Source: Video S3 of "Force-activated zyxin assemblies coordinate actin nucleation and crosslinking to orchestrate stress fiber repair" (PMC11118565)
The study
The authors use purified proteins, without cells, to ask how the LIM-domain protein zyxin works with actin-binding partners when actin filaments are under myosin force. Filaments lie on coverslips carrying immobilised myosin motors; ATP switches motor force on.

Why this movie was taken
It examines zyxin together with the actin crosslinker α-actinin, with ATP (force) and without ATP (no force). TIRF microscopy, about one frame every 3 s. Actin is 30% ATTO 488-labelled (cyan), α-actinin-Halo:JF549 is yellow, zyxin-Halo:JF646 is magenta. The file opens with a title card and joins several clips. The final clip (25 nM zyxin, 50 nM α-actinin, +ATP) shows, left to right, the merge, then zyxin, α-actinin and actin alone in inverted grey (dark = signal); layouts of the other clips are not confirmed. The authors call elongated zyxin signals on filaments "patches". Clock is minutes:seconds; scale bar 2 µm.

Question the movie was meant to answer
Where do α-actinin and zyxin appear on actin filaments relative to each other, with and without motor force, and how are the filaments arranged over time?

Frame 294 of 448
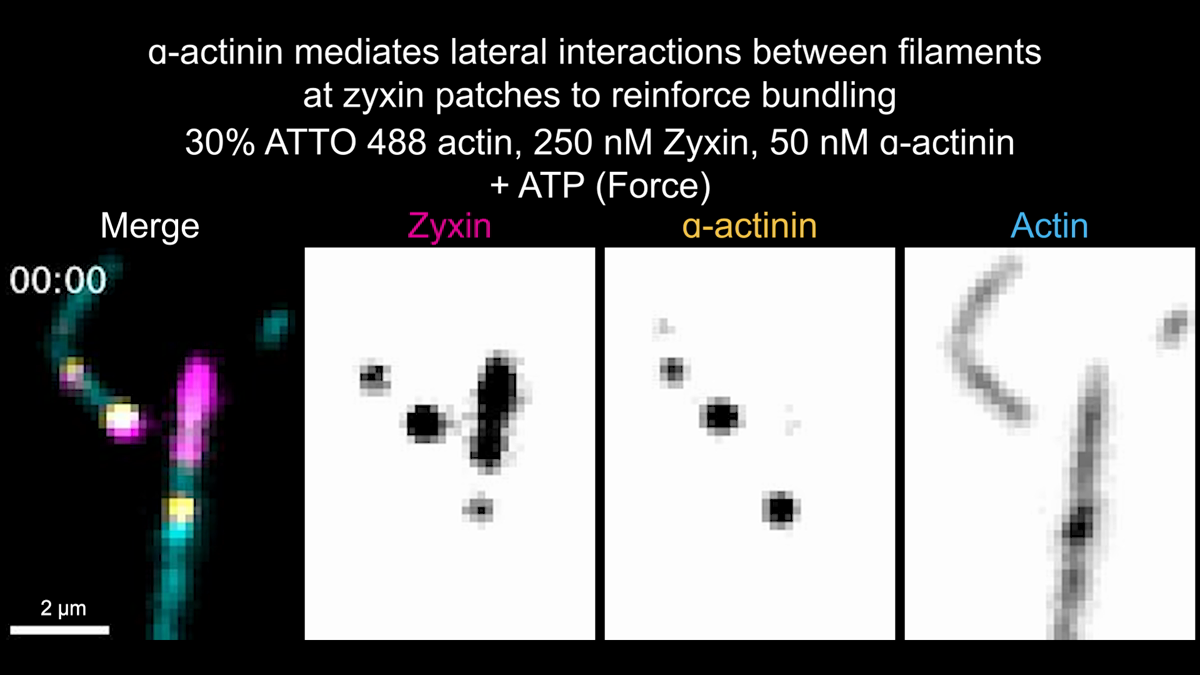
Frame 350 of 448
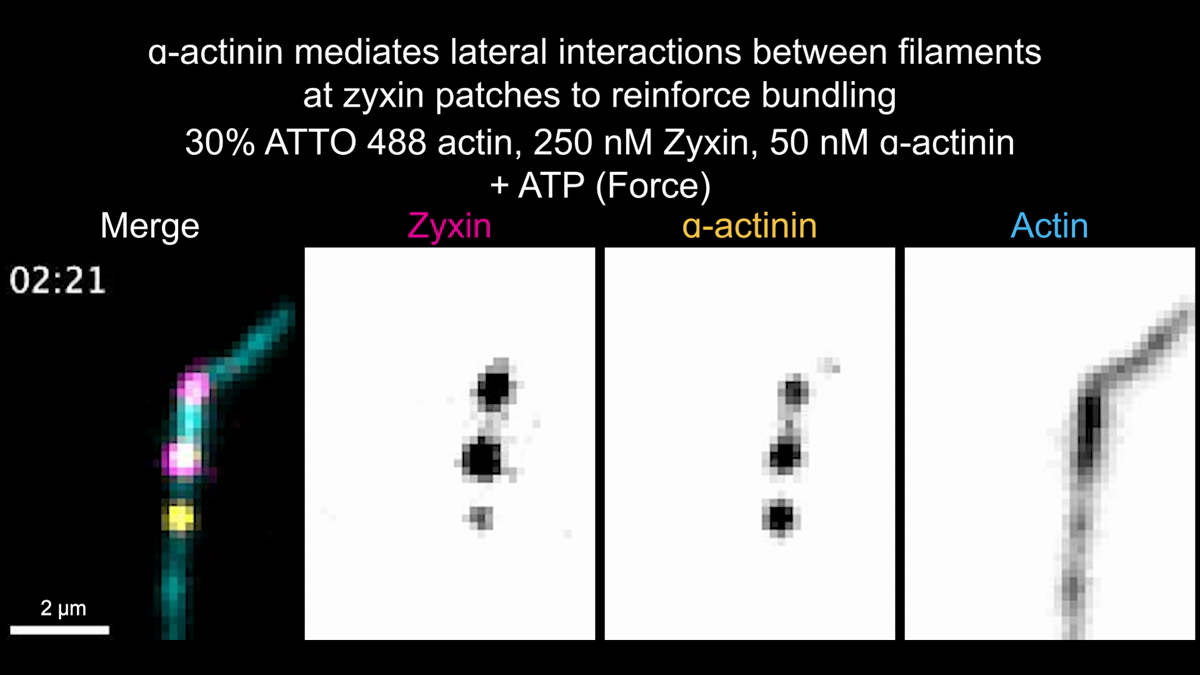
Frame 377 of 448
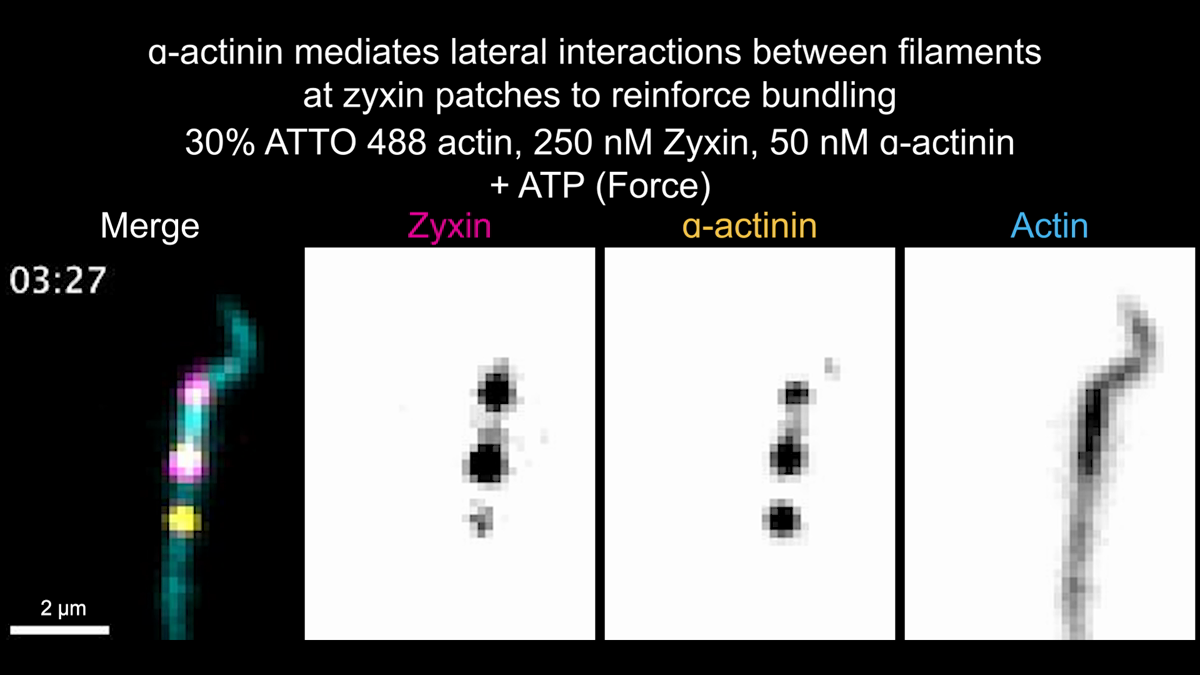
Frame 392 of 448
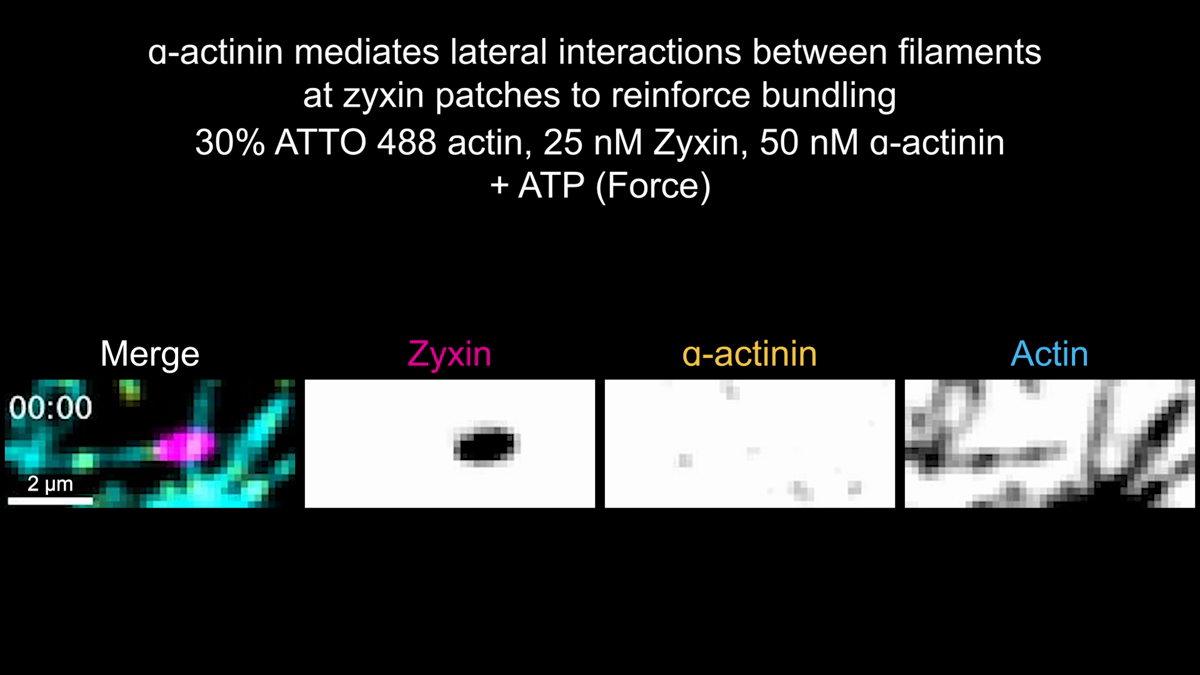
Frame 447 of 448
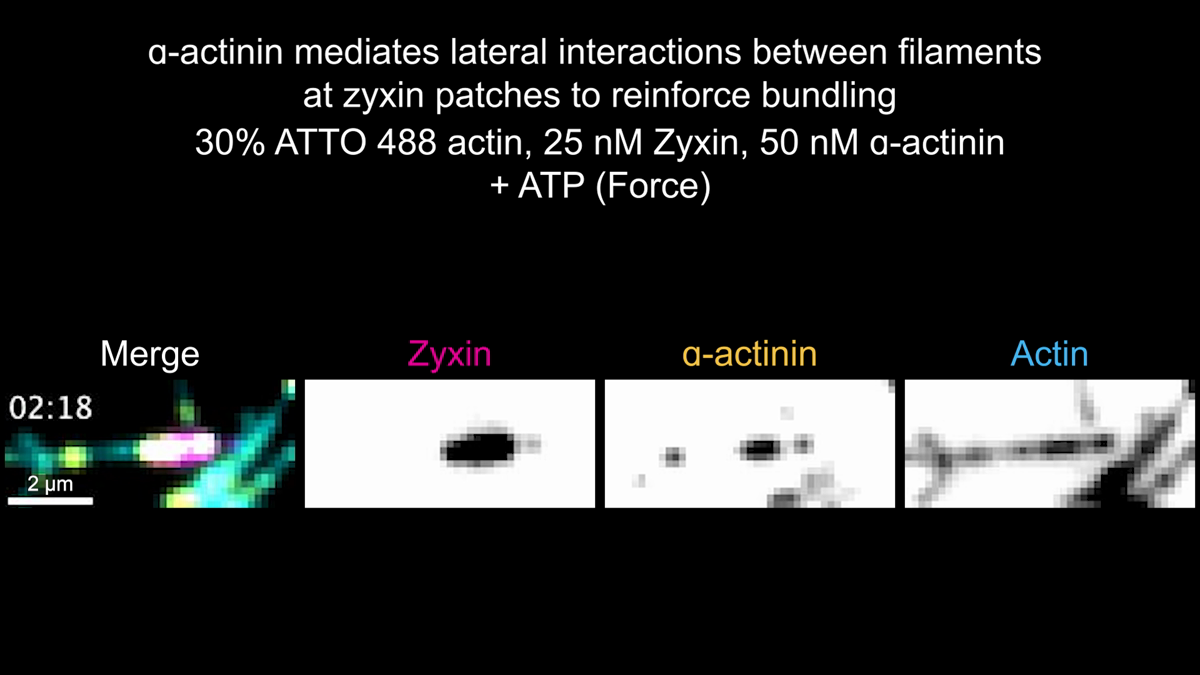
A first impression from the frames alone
A zyxin patch in an actin-poor gap seems to act as a template that actin later fills. At 00:00 strong zyxin about 1.5 µm long lies beyond the filament tip where actin is barely detectable, already aligned with the filament axis. The patch barely changes place or direction while neighbouring actin is displaced and folds in, and by 01:45 a dense straight actin segment and α-actinin occupy it. The authors' title covers α-actinin reinforcing bundling; less explained is that zyxin's line predicts where actin will later lie. Inference: a thin stretched filament guides capture, or a zyxin assembly does.

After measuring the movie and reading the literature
Zyxin patch guides moving actin into a bundle
In one filmed event a short stripe of the repair protein zyxin spans a small actin-poor gap, and about a minute later drifting actin filaments settle in line along it with the crosslinker α-actinin, which is an event the authors already show and describe as zyxin guiding filament zippering.

Tests that would decide the template claim could not be run: many events, patches not collinear with a filament end, unclipped actin data, and the same scene without α-actinin. What follows rests on one event.

The event itself is real. A zyxin stripe 1.5 µm long sits almost still for over two minutes at about +7°. It overlaps the tip of a straight filament, crosses a space with little actin, and meets a steep neighbour. Actin in the space is about 20 display units, against about 80 on the single filament and zero in background. The truly dim stretch is only 0.3-0.4 µm, near the optical resolution, because the steep filament already crosses the patch. From about 40 s that filament bends over and others fold in. By about 80 s the space holds about 200 units, lying at +2.4°, within 5° of the patch axis.

The template interpretation is only partly supported. Zyxin's axis predicts where actin ends up in 1 of 1 gap event, but the collinear filament on the left predicts it just as well (5-6°). Zyxin is also not a fixed mould: its left flank brightens in step with arriving actin, and the patch lengthens to 1.76 µm. In its favour, the dense actin fills the patch footprint and not the bare filament. A second clip, at 250 nM zyxin, shows a filament coming in at an angle and ending along the patch axis, but there a filament already lies under the patch. Without α-actinin, one zyxin bridge and one FHL3 bridge in Movie S1 kept their gaps empty; this suggests, and does not show, a need for the crosslinker. The movie's contrast also misleads: Figure S3D shows α-actinin puncta at the patch from the start, so the order of arrival of α-actinin and actin is not settled.

The finding is in the source paper. Figure S3D is a montage of this exact event, and Figure 3C appears to show it near 63 s under the heading 'Zyxin Bridge'. The text describes co-linear zippering along the patch, and the movie legend calls zyxin patches a molecular guide for zippering. Bridges without underlying actin are defined and counted in Figures 1 and S1. Only the alignment measurement is added here. Three searches found nothing closer. I score it low.

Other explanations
(1) The collinear left filament is the template, zyxin only adding adhesion: about 18%. For: same axis and line, and zyxin's left flank grows with the actin. Against: dense actin fills the patch footprint while the bare left filament stays near 100.
(2) A thin or sparsely labelled strained filament under the patch is the template: about 14%. For: clipped black, 30% label, gap box slightly above background, gap near the resolution limit. Against: actin falls to 5 where a single filament reads about 80; a patch rather like it in S1 (FHL3) is shown to lose its filament, actin 110-145 to about 15 under a persisting patch.
(3) New polymerisation: about 2%. No G-actin is listed for this assay, and filaments are seen bending in.
(4) Registration or splicing artefact: about 1%.

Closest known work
PMC11118565 (opened; source paper) is the nearest: same event, same guide reading, and the bridge label. It gives no axis measurement; the measured alignment of this one event is all that is left as new.
PMC11009352 (not opened, abstract opening only): VASP condensates organise and bundle actin; droplets, no force-bearing line.
PMC3749209 and PMC3711034 (not opened, abstract openings only): LIM proteins at damaged stress fibres in cells.
Three searches gave nothing closer.

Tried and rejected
Tests the template claim needs and that could not be run: patch axis against capture axis over many events; events where patch and filament end are not collinear; unclipped actin data; the same scene without α-actinin or with zyxin mutants.
Withdrawn from my first draft: that α-actinin appears only with the actin (Figure S3D shows earlier puncta).
Hidden normal-intensity filament: rejected with the left filament as positive control; a faint one is not excluded.
Repeated frames: present, harmless.
Imperfect controls without α-actinin: 1 zyxin and 1 FHL3 bridge in S1 keep their gaps empty until release, although another filament touches the FHL3 bridge at 06:52; 1 VASP patch in S2 does not zipper a crossing filament. Different protein or concentration, so suggestive only.
A first angle measurement of the 250 nM clip included the panel border and was discarded, then redone.

